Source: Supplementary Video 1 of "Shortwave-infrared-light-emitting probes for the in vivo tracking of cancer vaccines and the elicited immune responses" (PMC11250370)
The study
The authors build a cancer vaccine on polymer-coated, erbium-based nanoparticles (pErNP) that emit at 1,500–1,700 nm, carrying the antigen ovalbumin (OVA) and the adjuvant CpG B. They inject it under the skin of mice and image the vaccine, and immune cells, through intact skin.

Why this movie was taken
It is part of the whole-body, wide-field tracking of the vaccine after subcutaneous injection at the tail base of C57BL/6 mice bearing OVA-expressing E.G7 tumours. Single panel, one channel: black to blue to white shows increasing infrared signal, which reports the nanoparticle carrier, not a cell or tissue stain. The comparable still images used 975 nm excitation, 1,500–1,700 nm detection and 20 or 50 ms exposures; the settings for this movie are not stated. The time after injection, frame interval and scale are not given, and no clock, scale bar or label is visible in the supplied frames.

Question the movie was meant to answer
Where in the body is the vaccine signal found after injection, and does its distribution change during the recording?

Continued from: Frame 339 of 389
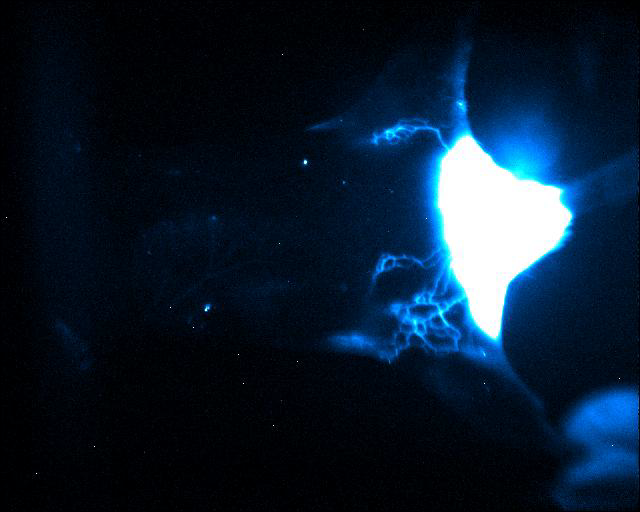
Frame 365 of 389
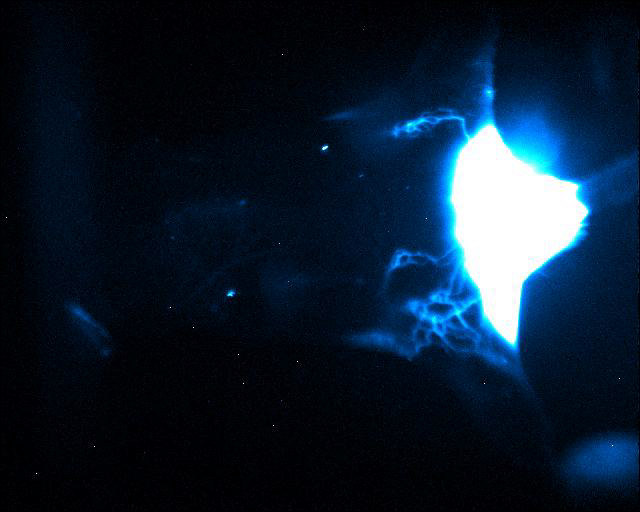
The vaccine carrier stays in the same depot and vessels while the mouse is pulled about, probably by the handler's hold on the hind limb. The body pauses, shifts sideways toward the second flank, pauses again and then slides tailward. In these moves the depot, both meshes, back specks and trunk haze travel nearly together, which is passive displacement and not lymph flow.

The last step differs. The front of the trunk and the ear jump tailward and toward the second flank in one frame while the depot and both meshes hardly move, and a patch of trunk haze brightens. The pull starts at the hindquarters, so it should not move the front first; a breath or twitch of the trunk is likelier, again with an organ such as the liver shifting inside. The first-flank loops keep their arrangement until this step, when they blur as one back speck becomes a streak; motion explains the lost detail better than emptying vessels. The patch headward of this mesh also dims then, and whether it is node, outlet vessel or lit skin remains open.

One ear signal brightens as it moves inward, fitting the earlier suspicion of weak illumination at the edge and giving no evidence of carrier arriving there.

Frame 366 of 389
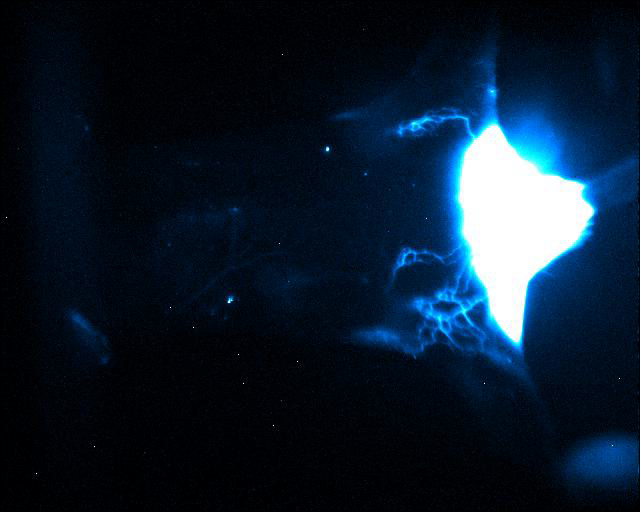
The vaccine-filled vessels are intact: first-flank loops that blurred one frame ago are clearer again and closed, with the same branches and strands to the depot. Lymphatics could not empty and refill that fast, so this confirms motion blur, and a speck on the back sharpens from streak to dot as well. The patch headward of this mesh also regains some definition, so its dimming was probably partly blur.

The front and rear of the body again move differently. The trunk and ear swing back toward the first flank, undoing most of their sideways jump, while the depot and both meshes now shift tailward. Recoil after a breath or twitch explains the front's return, and the hindquarters may be answering the same jolt or the handler's pull. Either way the vessels are carried with the skin, and the trunk haze, still brighter than before the jolt, reflects that movement and not arriving carrier.

Faint branching lines within the trunk haze become clearer as well. They could be superficial vessels holding a little carrier, or skin and fur texture. They do not show new uptake, and no redistribution is evident.

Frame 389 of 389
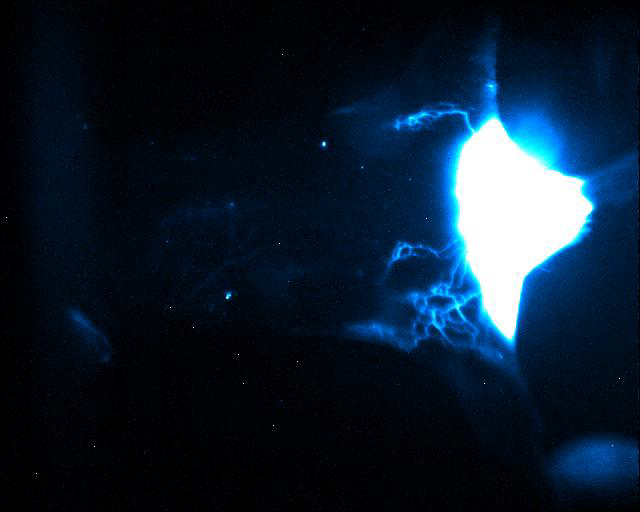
The vaccine ends the recording in the same compartments: a saturated tail-base depot feeding lymphatic networks on both flanks. The depot, meshes and back specks shift slightly headward early on, as the jolt settles or the handler's pull eases, then stay nearly still. The first-flank side of the depot and its mesh move most and the ear least, as expected of recoiling skin and a repositioned limb.

During the still stretch, neither mesh gains a branch or loses a loop, so any further transport is too slow to see or passes through vessels already full. The patch headward of the first mesh now tapers into a faint line along the flank. This fits the inguinal node's edge and its headward tract tilting into view, but a lit body edge could look the same.

Overall, the movie supports persistent bilateral drainage to probable inguinal nodes and beyond, without demonstrable redistribution. The breath-like flares of the trunk haze earlier in the recording favour some carrier in an organ below the diaphragm, probably the liver, though no control confirms it. Saturation hides any modest loss from the depot.

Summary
The vaccine carrier forms a saturated depot at the tail base and drains through superficial lymphatics on both flanks. In frame 1, drainage is already established: looping vessels leave the depot, faint tracts lead to a probable inguinal node, and a vessel-like tract continues headward. Rolling the mouse reveals a second probable node (frames 80–126), with its own mesh, kinked inlet and headward tract (frames 177–189). Views of the back show one depot supplying both sides (frames 196–198, 278–280 and 290–389).

Most changes come from handling. Nodes and vessels vanish and return within a few frames as the body turns or a hand passes over it: at frames 184–187, and at 281–284, when the depot is lost and is broad again two frames after the blackout. Limb stretching pulls depot and vessels together (frames 314–339), showing elastic skin displacement. A haze behind the chest flares for a frame or two about every 20 frames, probably with breathing (clearest at frames 4, 22, 65, 88, 126 and 146). During the still stretches before frames 336 and 389, no filling front or new branch is visible. Elapsed time is unknown, so no drainage rate can be given.

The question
The movie answers this partly. It clearly locates carrier in the tail-base depot and lymphatic networks (frames 1, 316, 389), in probable inguinal nodes (frames 1, 80–177), and in headward tracts (frames 1, 177). Axillary foci are tentative (frames 80–177). Carrier in the liver or a neighbouring organ is likely but unconfirmed.

No redistribution is demonstrated: the first-flank arch and loops remain recognisable from frame 1 to frame 389, and large brightness changes follow handling, covering or breathing. However, saturation hides changes in depot and node content, steady flow through filled vessels would be invisible, and the interval is unknown. Carrier signal also cannot show whether OVA or CpG remains attached, or immune activation.

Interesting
First, the trunk haze pulses like an organ moved by breathing. It brightens and bulges tailward at intervals of roughly 18–23 frames while nodes do not brighten, and it persists when the depot is covered (frame 282). Rare-earth particles injected into blood are known to collect in liver and spleen (PMC6891904). I am fairly sure the source is internal and moves with breath, less sure that it is liver, and unsure that all its light comes from carrier. Pre-injection imaging, a breathing trace and erbium measurements in liver, spleen and blood would test this.

Second, the flanks drain differently: several strands feed the first mesh, while one hooked vessel is evident on the second (frames 316, 389). This could reflect off-centre injection or anatomical variation. I am moderately sure of the difference, less of its cause. Repeated midline and lateral injections, with LYVE-1 and podoplanin staining, would test it.

Third, carrier occupies tracts headward of both probable inguinal nodes (frames 1, 177). Nanoparticles are known to travel from the inguinal to the axillary node in mice (PMC5897414), so particles may pass through the nodes or bypass them, exposing further nodes to vaccine. I am fairly sure of the tracts, unsure of the route. Early unsaturated imaging, node sections and drainage after inguinal node removal could distinguish these.

